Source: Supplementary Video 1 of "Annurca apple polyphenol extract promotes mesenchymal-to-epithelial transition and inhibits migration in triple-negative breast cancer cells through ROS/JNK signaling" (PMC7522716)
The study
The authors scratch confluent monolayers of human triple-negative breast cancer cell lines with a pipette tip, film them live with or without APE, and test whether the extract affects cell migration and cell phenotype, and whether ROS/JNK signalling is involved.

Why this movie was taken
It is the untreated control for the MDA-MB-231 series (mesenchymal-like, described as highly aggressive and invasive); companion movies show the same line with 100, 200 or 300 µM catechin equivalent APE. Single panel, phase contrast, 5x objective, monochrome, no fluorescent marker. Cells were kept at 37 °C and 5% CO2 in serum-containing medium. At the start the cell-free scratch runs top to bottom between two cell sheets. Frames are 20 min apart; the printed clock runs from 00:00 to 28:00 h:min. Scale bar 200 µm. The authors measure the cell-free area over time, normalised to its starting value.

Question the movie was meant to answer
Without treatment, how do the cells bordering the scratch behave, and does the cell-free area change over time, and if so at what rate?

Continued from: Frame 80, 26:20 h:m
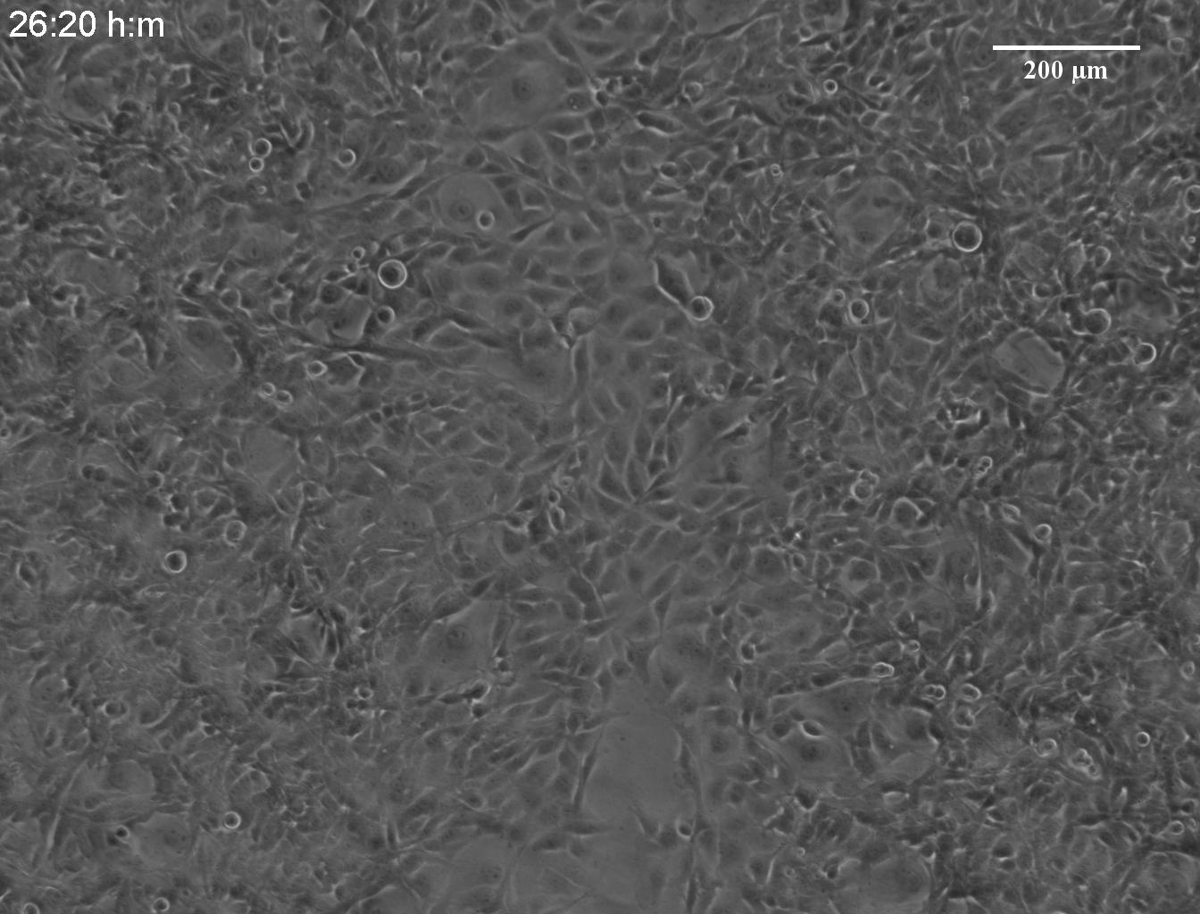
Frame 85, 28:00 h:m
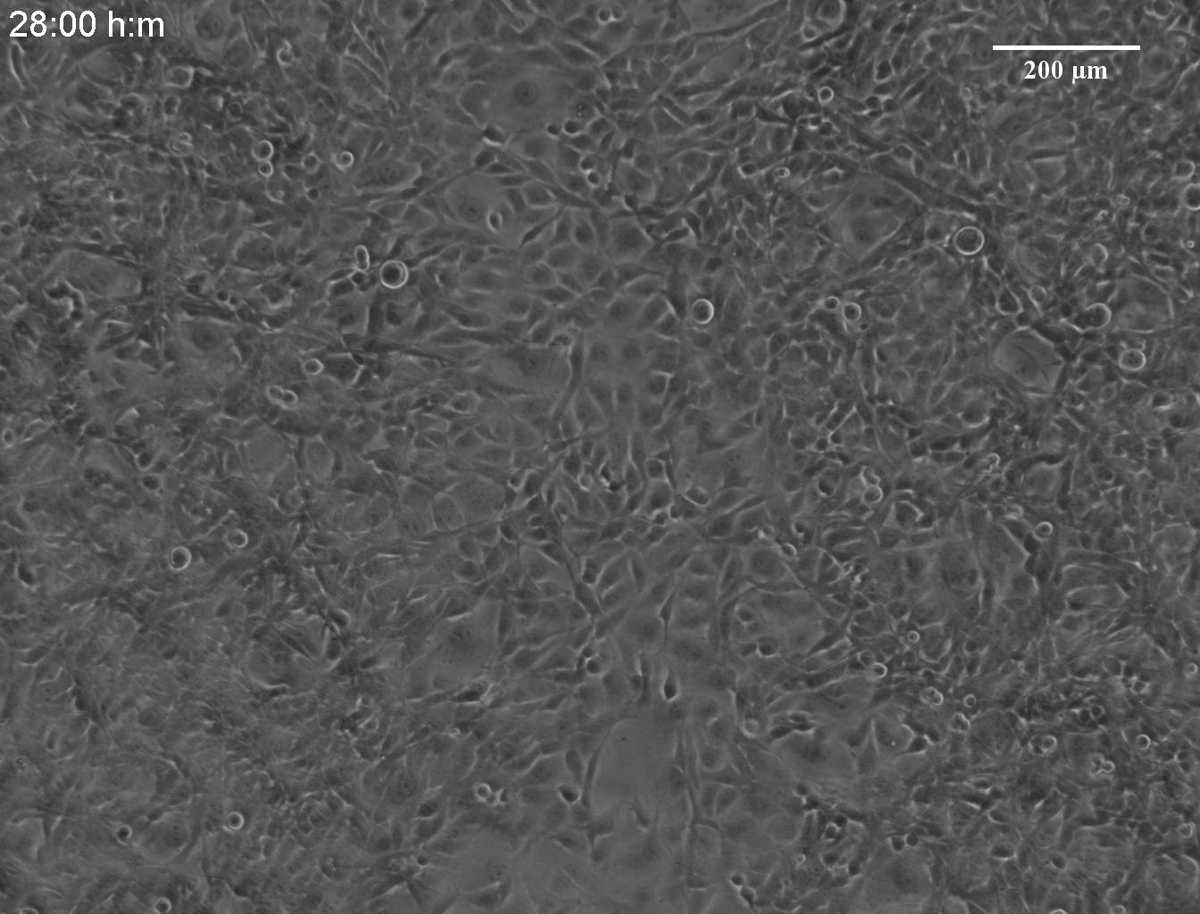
The untreated sheets end the movie still closing their last opening, which is not yet sealed. Cells wedged at its joined end spread about 40 µm farther in, while the side margins narrow the broad part by only about 10 µm, to roughly 100 µm, or about 3 µm/h per side. Cells therefore gain more ground from the junction, supporting the earlier reading; late slowing probably reflects less polarised borders and traction lost to rounding cells.

Along the seam, the dark angular cell keeps contracting, becomes a lobed body against its round neighbour by 27:20, and by 28:00 has given way to a dark, narrow spread cell, with the neighbour still round and single. It never becomes a smooth ball or a clear pair, so contraction and respreading fit better than mitosis. Deeper in the sheet beside the opening, another cell does round up by 26:40 and is paired by 27:00, a likely division. The lobed cell called blebbing death is now less certain: its bright body and small pieces give way to flat, crowded cells. Both giants stay undivided, the older past 20 h.

Overall, cells have covered about 98% of the scratch, mostly by migration near 10–13 µm/h per side until the fronts met, with division adding cells.

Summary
Scratching gives crowded, weakly joined MDA-MB-231 cells a free edge. Border cells become polarised and crawl into it, probably through Rac/Arp2/3-driven lamellipodia, integrin adhesion and myosin-driven retraction, none of which phase contrast shows directly. At 00:00 the borders are mostly compact; by 02:20 they are ragged, with tapered or fan-shaped cells pointing into the gap. After a slower first two hours, both fronts advance at about 10–13 µm/h, with local stalls, until about 20:00. Followers elongate, spread and stay largely contiguous. A few cells stand free ahead, first by 05:00 and again from 11:20, and the earliest are caught up by their sheet within about 2 h. Division adds cells: border cells very probably divide at 05:20–06:20, 11:40–12:00 and 14:00–15:20, and the isolated gap cell almost certainly does at 14:40–15:00. Dividing cells round up, then respread and crawl. Opposing fronts touch by 20:00 and seal the narrower half by 25:20 without obvious recoil. The last opening narrows more slowly and remains at 28:00, about 100 µm wide, filling mainly from its joined end.

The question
The movie answers it clearly for this field. Untreated border cells polarise and crawl inward from both sides, and the cell-free area shrinks almost completely. Mean gap width falls from roughly 560 µm at 00:00 to 450 at 05:00, 290 at 11:20 and 200 at 15:40. The area drops by about 2.5% of its starting value per hour in the first 2 h, then nearly linearly at 4–5% per hour to 11:00 and 3–4% per hour to 20:00, with half gone around 11:30–12:00. Fronts meet at about 20:00, and by 28:00 about 98% is covered. Late rates are less certain because thin cells blur the edge. The movie only partly separates migration from proliferation, and alone says nothing about the extract or ROS/JNK. The paper's other MDA-MB-231 control movie is this same recording, so it adds no second field.

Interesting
Two very large cells round up, one by 07:20 and one by 14:00, and remain undivided at 28:00, whereas another large flat cell rounds at 20:20 and gives way to several bodies. Polyploid cells may differ in mitotic outcome, from arrest or death to multipolar division. The persistence is certain, the cause is not. Histone and tubulin reporters with a caspase dye would decide.

The isolated gap cell contracts, re-extends and divides, but neither it nor its daughters move toward either sheet before the fronts reach them. Crowding, rather than a soluble cue, may direct border cells. This is weak evidence from one lineage; tracking many isolated and border cells, with and without conditioned medium, would test it.

After 20:00 the side margins slow to about 3–7 µm/h while the joined end advances. Loss of polarity, mitotic rounding or medium depletion could explain this. Confidence is moderate, from a single opening; blocking division, refreshing medium and varying scratch geometry would separate them.

